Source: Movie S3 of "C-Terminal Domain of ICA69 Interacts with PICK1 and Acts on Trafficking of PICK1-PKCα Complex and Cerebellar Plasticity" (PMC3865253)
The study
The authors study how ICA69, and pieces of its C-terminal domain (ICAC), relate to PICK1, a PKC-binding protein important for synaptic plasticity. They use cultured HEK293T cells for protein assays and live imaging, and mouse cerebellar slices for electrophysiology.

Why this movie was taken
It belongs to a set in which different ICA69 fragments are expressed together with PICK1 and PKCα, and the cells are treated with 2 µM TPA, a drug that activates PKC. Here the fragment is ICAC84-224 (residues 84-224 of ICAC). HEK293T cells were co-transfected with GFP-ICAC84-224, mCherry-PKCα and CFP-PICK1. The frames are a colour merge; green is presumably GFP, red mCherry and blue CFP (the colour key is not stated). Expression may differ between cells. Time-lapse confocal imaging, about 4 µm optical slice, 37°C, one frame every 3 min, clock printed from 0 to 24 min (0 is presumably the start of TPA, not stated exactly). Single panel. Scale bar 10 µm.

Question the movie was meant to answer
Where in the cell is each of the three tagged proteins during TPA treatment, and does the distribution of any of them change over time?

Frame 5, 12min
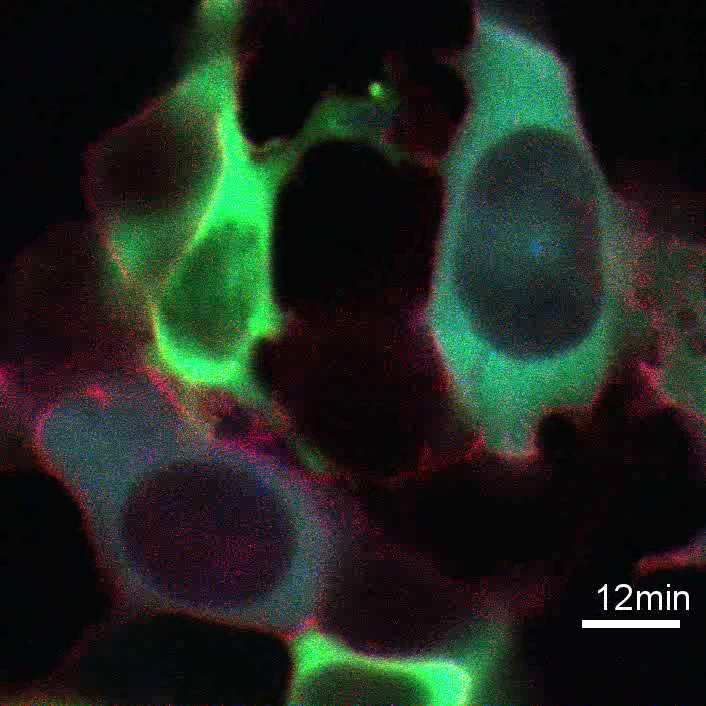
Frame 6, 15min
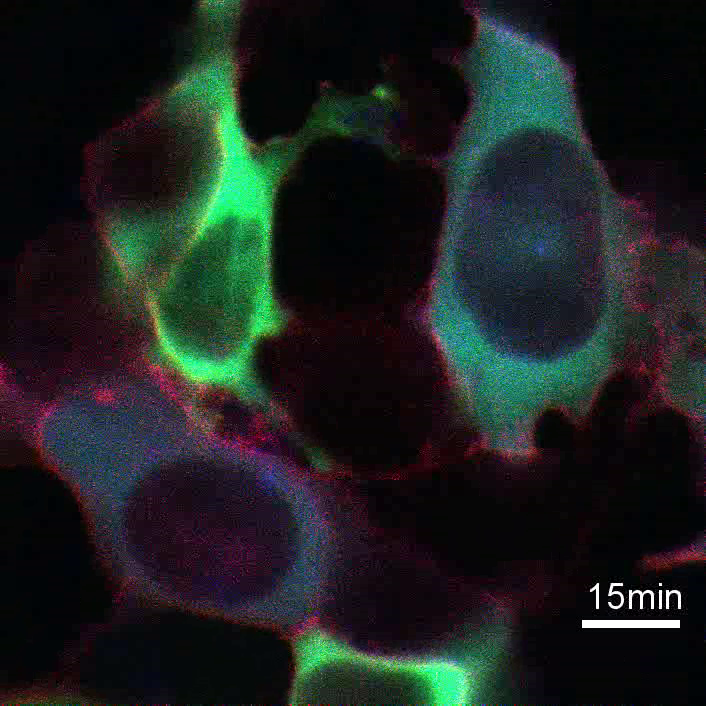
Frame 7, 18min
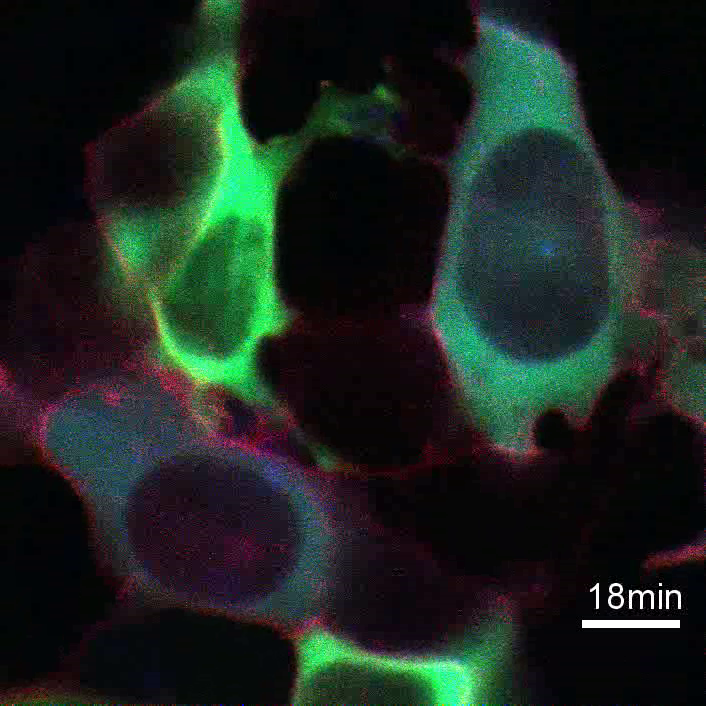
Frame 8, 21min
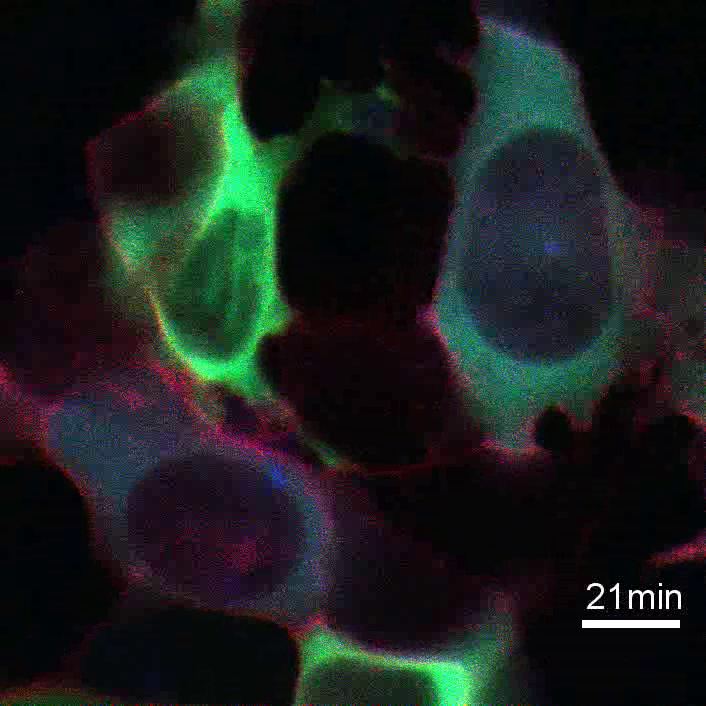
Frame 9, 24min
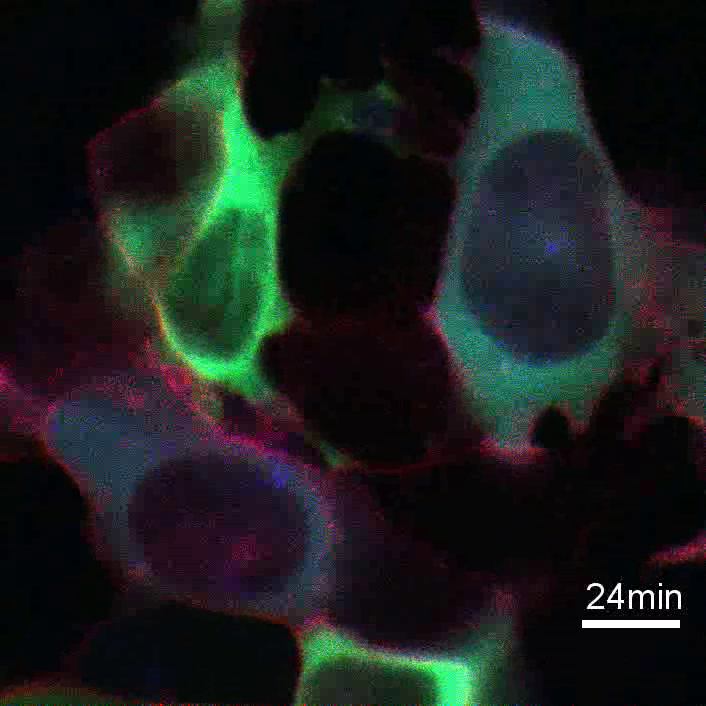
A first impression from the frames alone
A CFP-PICK1-rich perinuclear focus forms late and stays. Seen: a compact CFP-rich spot becomes clear at 15 min, recurs at 18 min, is larger and sharper at 21 min and is still present at 24 min. No GFP or mCherry spot clearly matches it. Known: PICK1 has a membrane-binding BAR domain, and PICK1 and ICA69 sit near the trans-Golgi in beta cells (PMC3635858). Inference: some PICK1 may gather on a Golgi or endosomal membrane, without the fragment and away from the PKCα-lined border, after most PKCα has moved. The delay of about 15 min could mean a step downstream of PKC activation. Other options are a lysosomal or autophagic body that keeps CFP fluorescence, or a structure drifting into focus. It is one cell.

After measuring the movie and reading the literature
A small PICK1-channel spot appears beside one nucleus
In one of six cells checked in a drug-treated culture, a spot about 1.5 to 2 micrometres wide in the PICK1 colour channel builds up beside the nucleus late in a 24-minute film without a matching rise in the two partner proteins, but what it is, and whether the drug caused it, is untested.

PICK1 carries PKCα and has a membrane-binding BAR domain. The movie asks whether an ICA69 fragment, ICAC84-224, keeps PICK1 in the cytosol while TPA drives PKCα to the cell border. The paper answers yes, with PICK1 and the fragment both diffuse. The first reader noticed a late blue spot beside one nucleus.

What cannot be tested comes first. There is no untreated cell, PKC inhibitor, CFP-only cell, organelle marker or z-stack. The cause of the spot, its membrane and even its identity as PICK1 therefore stay open, and the count is one spot in one of six cells checked.

The spot is there. Blue relative to nearby cytoplasm goes from 1.06 at 0 min through 1.19 at 9 min to 1.43 at 15 min, 1.70 at 21 min and 1.61 at 24 min. Green stays at 0.93 to 1.02 and red is never enriched. From 15 min it is the strongest blue feature in the cytoplasmic ring. Its onset is gradual.

Colour levels drift, so I used an internal reference: a blue dot in the tall cell's nucleus stays at 1.86 to 2.15 from 3 to 24 min. Rescaling alone would not make only the perinuclear spot grow. The nuclear outline enlarges until 9 min and is then stable, while most growth of the spot comes later. A structure moving into the plane by itself remains possible.

Some results went the other way. A search for persistent new blue-only patches found five in three of six cells, including border patches and the old nuclear dot. Only this one is compact and perinuclear, but the test alone is not specific. Early registration is weak, and compression is visible late. The published panel shows only a faint patch.

Neither of two other movies shows a blue-only spot. With full-length ICA69, PICK1 clusters rise from 48 to 91 detections but carry ICA69 in proportion, and the authors report that increase. They also report PICK1 clusters with non-binding partners. In Figure S3, some PICK1 puncta lack ΔICAC by eye. Juxtanuclear PICK1 clusters are known in GH1 cells. PKC activation gathers recycling endosomes near the nucleus in HEK293, but PKC goes there too and is not enriched in this spot.

A familiar kind of PICK1 cluster is my best guess, at about 45%. A structure moving into focus and an autofluorescent body follow. The delayed step downstream of PKC is speculation, so interest is low.

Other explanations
1. A pre-existing structure that moved into the optical section, about 25%. For: a single section of about 4 um; the cell shifts about 50 px and nuclear area rises from 188 to 210 um2 over 0 to 9 min. Against: nuclear area is then flat (209 to 214 um2) while contrast climbs from 1.19 to 1.70. Vertical movement of the structure alone is not excluded.
2. Autofluorescent or CFP-retaining lysosomal or autophagic body, about 20%. For: blue only, next to the nucleus; a blue dot with no TPA-timed growth after 3 min exists in another nucleus. Against: the spot grows relative to cytoplasm while that dot stays level. No marker or untransfected cell separates them.
3. Display scaling, bleaching or compression, about 10%. For: levels drift, chroma is blocky, the drop in red at the spot (0.70 at 21 min) may be a chroma artefact, and the patch search also returned edge patches. Against: the nuclear dot is level and the spot recurs in four different frames.
4. PKC-driven gathering of recycling endosomes (pericentrion), a subset of the best explanation. For: known in HEK293 after 15 to 60 min of PKC activation. Against: classical PKC gathers there (abstract), yet mCherry-PKCα is not enriched in the spot.

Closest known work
Nearest opened: PMC3865253 (source, passages): same proteins and TPA; clusters of PICK1 with full-length ICA69 increase with time. Different here: a single spot, the 84-224 fragment, and no rise in the fragment.
PMC3635866 (opened in passages): juxtanuclear PICK1 clusters in GH1 cells, negative for transferrin receptor and LAMP1; no TPA time course.
PMC3635858 (opened): PICK1 and ICA69 near the trans-Golgi in INS-1E cells, mature granules with PICK1 only; no PKC activation.
PMC3823608 (opened): PKC activation gathers recycling endosomes near the nucleus in HEK293; PICK1 not in the passages read.
PMC5604983 (abstract only): classical PKC gathers there; PKCα is not in this spot.
PMC4751430 (opened): live PICK1 puncta in COS7 with syntabulin; no TPA.
PMC9201945 (opened): Ca2+ drives PICK1 dimers and tubules in COS7.
Left as new: one late PICK1-channel spot in one cell with this fragment.

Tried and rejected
Fixed-threshold nuclear segmentation failed in late frames; replaced by ellipse fits and registration. Peak counting in the main movie gave 47 to 73 peaks per frame, many at cell edges, so not used. Blue/green ratio maps alone mislead: a blue-rich strip at the cell's border is there from 0 min. The persistent-patch search was not specific, 5 patches in 3 of 6 cells. Display rescaling as full explanation is disfavoured by the nuclear dot. Figure 6A could not serve as independent proof.

